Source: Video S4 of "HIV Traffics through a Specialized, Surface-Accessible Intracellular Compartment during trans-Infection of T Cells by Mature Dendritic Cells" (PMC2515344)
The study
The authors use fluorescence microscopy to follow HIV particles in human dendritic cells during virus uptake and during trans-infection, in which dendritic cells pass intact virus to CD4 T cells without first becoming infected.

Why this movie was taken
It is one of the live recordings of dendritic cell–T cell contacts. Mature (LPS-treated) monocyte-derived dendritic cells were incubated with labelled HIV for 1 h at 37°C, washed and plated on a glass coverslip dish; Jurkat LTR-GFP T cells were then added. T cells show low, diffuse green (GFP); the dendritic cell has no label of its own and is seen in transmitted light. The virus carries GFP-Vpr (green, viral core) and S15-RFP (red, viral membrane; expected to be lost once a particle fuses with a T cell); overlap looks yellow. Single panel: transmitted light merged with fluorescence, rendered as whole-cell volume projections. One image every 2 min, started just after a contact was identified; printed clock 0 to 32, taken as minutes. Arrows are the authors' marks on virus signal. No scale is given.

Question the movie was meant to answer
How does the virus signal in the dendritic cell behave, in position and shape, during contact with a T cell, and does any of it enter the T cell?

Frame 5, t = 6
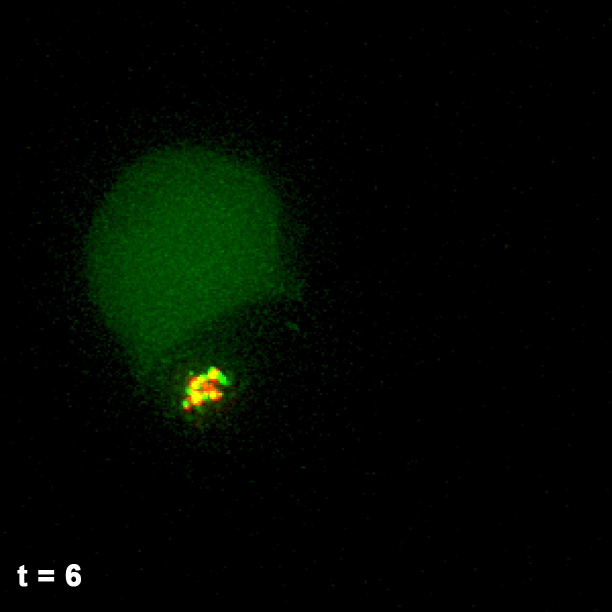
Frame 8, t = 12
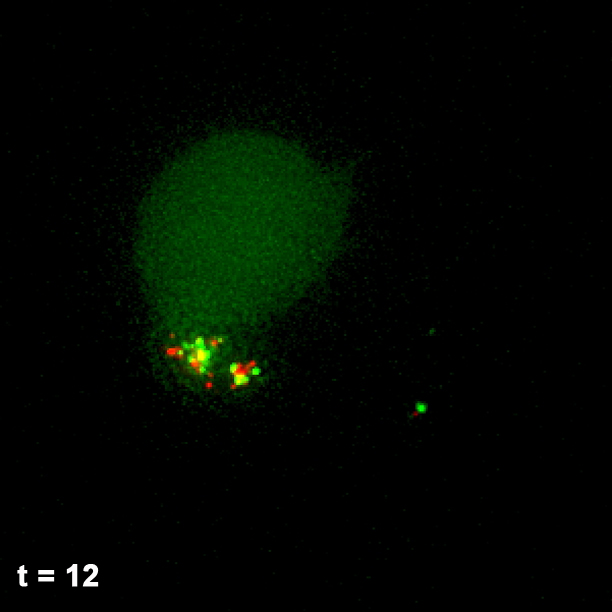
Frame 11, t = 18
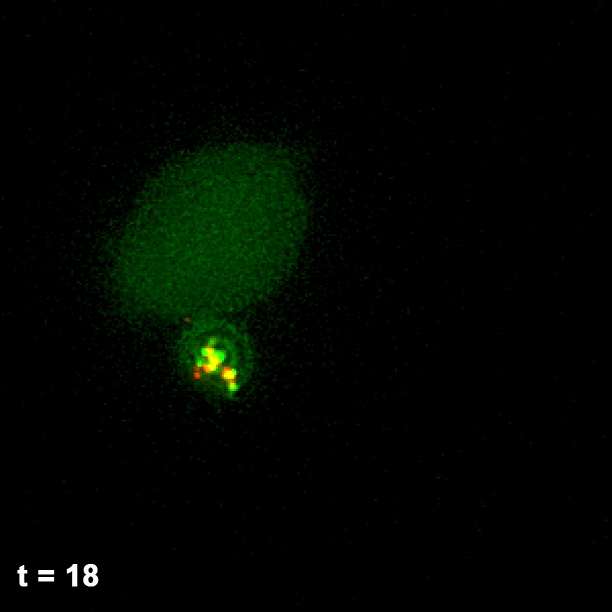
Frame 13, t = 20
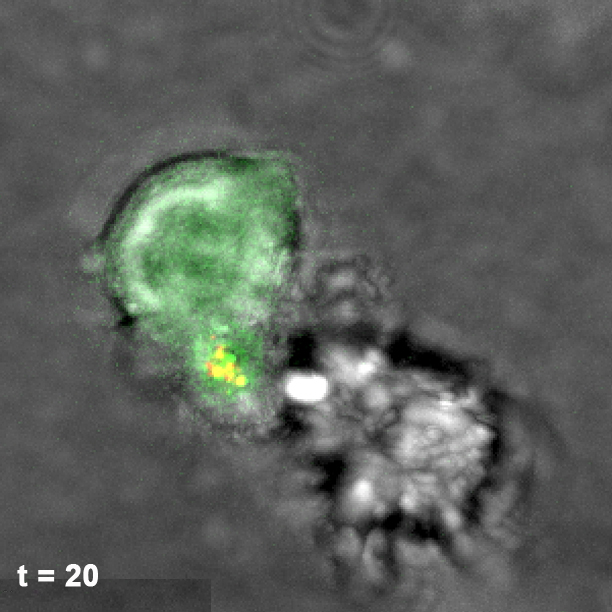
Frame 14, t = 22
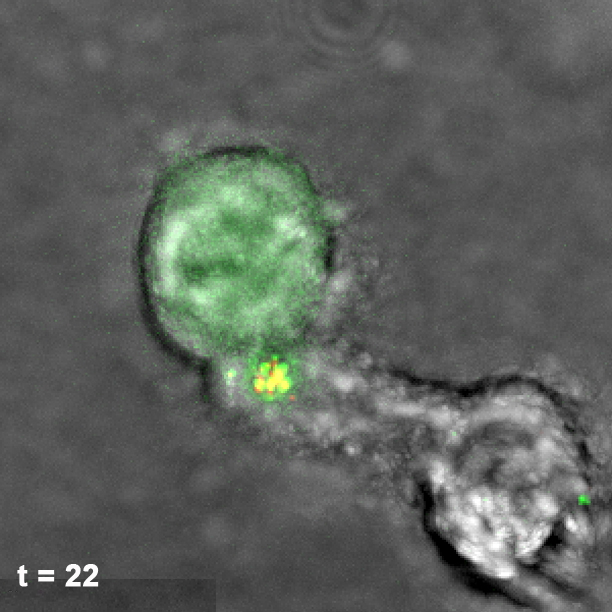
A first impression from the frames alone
The virus store stays beside the T cell while the dendritic cell body travels away, recoils and swings round. Seen: at t=6 the store lies inside the rounded dendritic cell. By t=20 it sits in a faint lobe under the T cell, with the granular body to one side. From t=20 to 32 the body moves out, back and around, while the store keeps its place near the T-cell base. Inference: the store is mechanically coupled to the contact and the cell body moves relative to it, so polarization need not require long transport of virus through the cytoplasm. Alternatives are a dendritic cell process pinned by adhesion, T-cell pulling, a dendritic cell fragment being held or nibbled by the T cell, or a T-cell trailing edge carrying surface virus.

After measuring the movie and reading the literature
HIV store stays while dendritic cell body moves
In one filmed contact, stored HIV stayed near the T cell while the main body of the dendritic cell moved off and swung about; a similar hold is seen for a limited time in two other filmed contacts, but what holds the virus there was not tested.

Mechanical coupling, the first reader's inference, is untested: it needs membrane dyes, 3D tracks and adhesion blockade, none available here. One measurement also went against it: in Video S4 the store's steps follow the DC body (0.77) at least as well as the T cell (0.66; n=6).

The observation itself holds. Mature dendritic cells (DCs) gather HIV into a pocket that the source paper says polarizes to the T-cell contact and stays there. Background marks in S4 are stable to about a pixel. At t=20-32 the store's position varies by 14 px RMS relative to the T cell and 56 px relative to the DC body, with a T-cell diameter of about 210 px. It is not fixed: at t=20-22 it moves 48 px, with both cells.

The movie has no transmitted light at t=8-18, but Fig S2 supplies it at 8-14 min. By 8 min the granular body lies to one side and the store sits in a lobe that looks continuous with it. This and the bridge at t=22 argue against a detached fragment.

Before that, at t=0-6, the T cell moves about 87 px while the store moves under 10. Its distance from the DC centre barely changes (75 to 66 px), though this rests on hand marks and four frames, and marking error could erase the contrast. In this contact, polarization looks mostly like the T cell's arrival.

All 3 contacts with a compact store show less variation relative to the T cell than to the DC body: ratios 2.7 (S4, t=6-32), 2.0 (S1, t=6-34) and 3.3 (S2). The cases differ. In S2 the body swings without travelling away. In S1 the store circles the T cell nearly as much as the body does, and by t=66 it has left, about 225 px from the T-cell centre. So the hold can end. The early phase was seen in 1 of 2 testable contacts: in S1 the store itself came round to the T cell, by transport, swivel or edge sliding. S3 is no test.

Thus the geometry is seen; the cause is not. An adherent DC lobe pinned to the glass fits S4 nearly as well as anchoring to the T cell; S2 mildly favours the T cell.

Persistence at the interface is already in the source paper. What is left as new is which cell moves, which the passages read do not discuss. Nine searches found no such account, but two relevant papers could not be opened. With three contacts, 2D projections and hand-marked bodies, this is a modest new case of known retention at a synapse.

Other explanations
1. DC lobe pinned to the glass (0.35). For: in S4 at t=20-32 store RMS in the dish (16 px) is as small as relative to the T cell (14 px). Against: the store moves 48 px at t=20-22 while the T cell moves 35 px the same way; in S2 the store ranges 65 px sideways in the frame, T-relative RMS 16 px, though S2 dish drift was judged only by eye from its static rings. 
2. No anchor: the DC stays in contact and the store simply lies in the slow, adherent part of it (0.2). For: equal or better step correlation with the body (0.77 vs 0.66); S1 release by t=66. Against: store-body variation 2-3 times store-T. 
3. Active transport of the store through the DC (0.1 for S4 t=0-6; 0.4 for S1 t=0-6). For: in S1 the store goes from far side to contact, store-T 267 to 120 px. Against: store-DC-centre distance there stays 94-111 px, which swivel or edge sliding would also give. 
4. DC fragment held or nibbled by the T cell (0.05): Fig S2 and the t=22 bridge look continuous; no membrane dye. 
5. Store on a T-cell trailing edge (0.05): it begins inside the DC outline. 
6. Drift or splice artefact (<0.03): a check.

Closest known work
Nearest: PMC2515344 (opened, source): reports the store staying at the interface. Left as new: measured motion of store relative to T cell and DC body, and, in S4, that the T cell shifts towards the store. 
PMC3640963 (opened, passages): fixed confocal image of the HIV compartment polarized to the contact; ICAM-1/LFA-1 in conjugate formation; no motion analysis found. 
PMC7163131 (opened, passages): proposes membrane trafficking delivers HIV to the DC-T synapse, the transport view; no relative tracking found. 
PMC4356592 (opened, passages): virus in plasma-membrane invaginations at the DC periphery, consistent with a store near the edge. 
PMC3187690 (opened, review passages): nothing equivalent found. 
PMC12804990 (opened, passages): DC centrioles stay near the cell centre at synapses; different cargo. 
PMC4549951 (abstract opening only): T-cell shape change on DCs. 
PMC2922156 and PMC2575140 could not be opened, so two relevant papers are unchecked.

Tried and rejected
Drift in S4: excluded. S1 in dish coordinates: rejected, since background texture and a red speck shift and matching fails at several steps. Automatic body masks miss the store side of the DC and give misleading edge distances, so bodies were hand-marked and jitter-tested. Step correlations to find the anchor: did not favour the T cell in S4 (0.66 vs body 0.77); S1's 0.92 and S2's 0.69 favour it, but S1 is inflated by shared shifts. Early-phase ratio in S4: jitter range reaches 1.12, so not conclusive. Store touching T cell (distance 0): not used, because green haze merges with the T-cell mask. S1 t=36-66 was not formally tracked; the t=66 separation is a reading from displayed frames. Body position at t=8-18 is not visible in the movie; Fig S2 covers 8-14 min only, none at 16-18.

